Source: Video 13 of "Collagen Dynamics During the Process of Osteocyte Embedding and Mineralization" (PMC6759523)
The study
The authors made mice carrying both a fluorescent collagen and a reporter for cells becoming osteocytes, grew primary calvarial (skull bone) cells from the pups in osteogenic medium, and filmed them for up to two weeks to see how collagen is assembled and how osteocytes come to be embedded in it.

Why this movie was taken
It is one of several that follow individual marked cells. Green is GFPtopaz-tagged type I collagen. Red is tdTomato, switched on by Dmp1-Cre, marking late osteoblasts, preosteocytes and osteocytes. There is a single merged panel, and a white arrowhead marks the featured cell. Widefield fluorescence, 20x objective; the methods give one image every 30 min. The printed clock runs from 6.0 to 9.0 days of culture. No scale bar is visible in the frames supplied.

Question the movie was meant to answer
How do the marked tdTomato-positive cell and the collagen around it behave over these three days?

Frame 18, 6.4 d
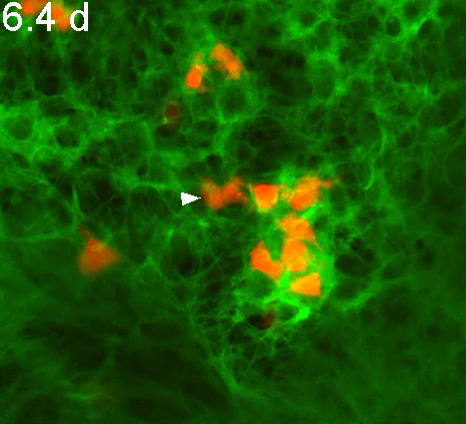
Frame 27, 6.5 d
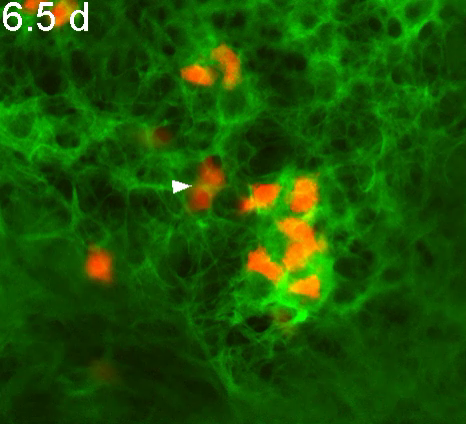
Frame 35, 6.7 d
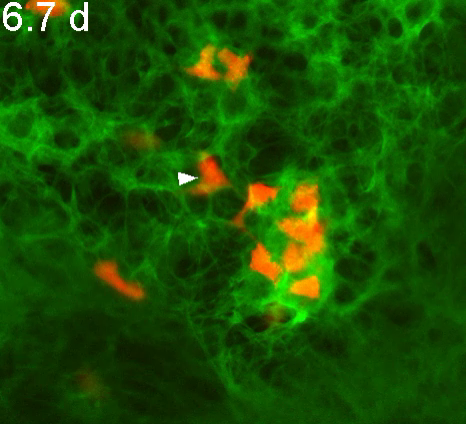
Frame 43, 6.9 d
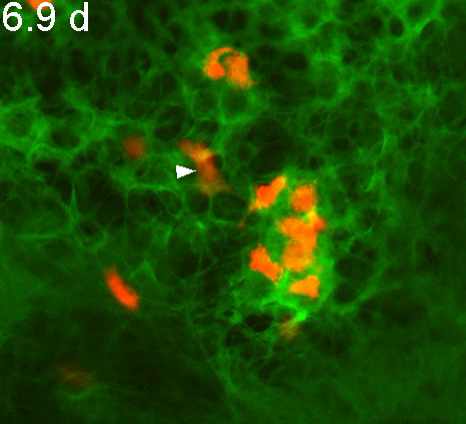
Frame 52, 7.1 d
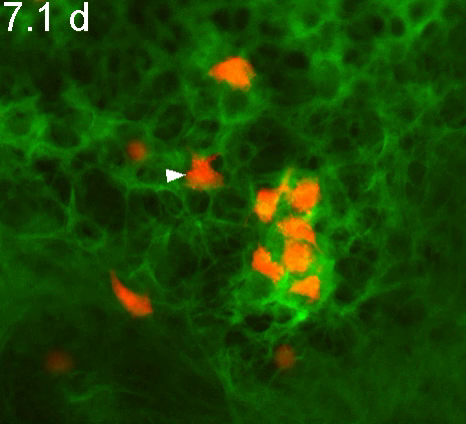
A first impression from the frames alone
A vacated collagen space clears, widens and becomes smooth-rimmed with no marked cell in it. Seen: once the arrowed cell has withdrawn (about frames 18-27), its old space is first crossed by fine strands in its lower part. From about frame 99 these shift to the rim, and by frames 117-143 it is a smooth, clear ellipse, while the adjoining space changes little. Inference: an unlabelled cell may have moved in and be pushing or digesting collagen, or rim tension may be rounding the hole. A space that relaxed passively or filled with new matrix should shrink instead. This suggests that remodelling of a lacuna-like space can be separated from the marked cell that occupied it.

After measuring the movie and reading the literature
A collagen hole left by one cell rounds up
In one pocket of a collagen mesh, after a glowing bone-forming cell had left, the top and bottom edges later moved apart until the pocket was a smooth, cell-sized oval; two other pockets left by marked cells did not do this, and what pushed the edges apart was not seen.

First, what is missing: nothing in this movie can show whether an unlabelled cell lies in the space. There is one merged panel without DIC, membrane or nuclear label, in widefield with a chosen best plane. The cause is therefore untested. Of three spaces seen to be vacated by a marked cell, one later expanded; the neighbouring space and Movie 14's lacuna L1 did not.

What is seen is a real local change. From frame 40 the space has no red signal above background. Between frames 86 and 143 its clear part opens from about 15 to 25 pixels in height while its width hardly changes. The upper rim rises, mostly in frames 94-118; the crossing strand and lower edge descend, mostly in frames 106-126. The result is a smooth, cell-sized oval. Opposite rims both moving out by at least 3 pixels was found here and in none of 15 picked control holes, though one reached 2.8 and the controls are noisy.

The first account needs correcting. Counting the thin part below the strand, the pocket was nearly as large at frames 30-48, and it was roundish at frames 27-34. One compartment expands as the other fills. The adjoining space was also occupied and left by the same cell, and it became streaked without growing.

Other results go against a special event. Four of 15 control holes grew as much in mean diameter and two gained as much roundness; five of 11 grew at least 1.3-fold in area, and 81% of field windows changed more. Interior brightening is matched by the background.

Blur at frames 78-83 and a contrast step at 84 precede the main change. Strut width is steady and simulated blur leaves the edges in place, but a strand sinking in depth is still possible.

By inference, an unlabelled cell pressing outward is the likeliest cause, a little better than even. Marked cells are a minority, both arrowed lacunae in Movie 12 are visible before their cells turn red, and the authors describe cells pushing collagen out to form lacunae. Maturation or tension without an occupant is the main rival; proteolysis is untested.

Fig. 6C, S2, S5 and Fig. 7 do not follow the vacated space. The source is the nearest paper I opened; what remains new is one lacuna followed after its cell left.

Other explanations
1. Matrix maturation or tension rounding the hole with no occupant (about 22%). For: 4 of 15 control holes enlarged as much by diameter and 5 of 11 by at least 1.3-fold in area; the space changed less than 81% of field windows (correlation 0.81). Against: opposed rim motion in 0 of 15 controls, while base and strut stay put.
2. Focus or depth change, or a strand sinking out of plane (about 14%). For: widefield, 5 planes, best plane chosen. Against: constant strut width, blur does not shift the edges, gradual motion. Local tilt cannot be excluded.
3. Pulling by nearby tdTomato cells (about 6%). For: the right-hand cell shows a process near the upper right rim at frames 100-112. Against: the lower strand moves the other way.
4. Proteolysis (about 3%). For: the strand stops being a separate ridge. Against: it first moves to the rim; untested.

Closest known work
Nearest opened: PMC6759523 (the source): same pushing-out of collagen to make smooth holes and moves between lacunae. Left as new: following one lacuna after its marked cell left, and its later rounding (1 event). Lu et al. 2018 (not opened, not found in searches; known through the source's citation): cells push collagen outward to form holes. PMC12012225 (opened for keywords): fibrils moved and looped by cell forces; no lacunae in the passages read. PMC9664540 (opened for keywords): lacunae and osteoblast shape in nodules; no vacated lacunae in the passages read. Cancer-cell microtrack papers such as PMC10729874 and PMC9110550 (not opened, abstracts only) concern channels through collagen. Seven searches in all.

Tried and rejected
Loss of focus as the main cause (constant strut width, simulated blur). Drift. Faint tdTomato occupant (red equals background). Neighbour as an unvacated control. The automatic count of 79 minima (median area ratio 1.68) was set aside because many were not real holes; it too goes against enlargement being special. The 15 picked holes are noisy: several jump between ridges (e, f, l, o) and some segmentations fail, so the 0 of 15 is a weak control. My first draft said no control gained as much roundness; that holds for the a check segmentation but not for a check (holes k and o gained as much or more). Circularity is inconclusive: a check traces jump, and a check gives 0.67 to 0.83 at best but 0.72 at frame 143. Movie 14 L1 refilled by a faint red cell: too weak to claim.

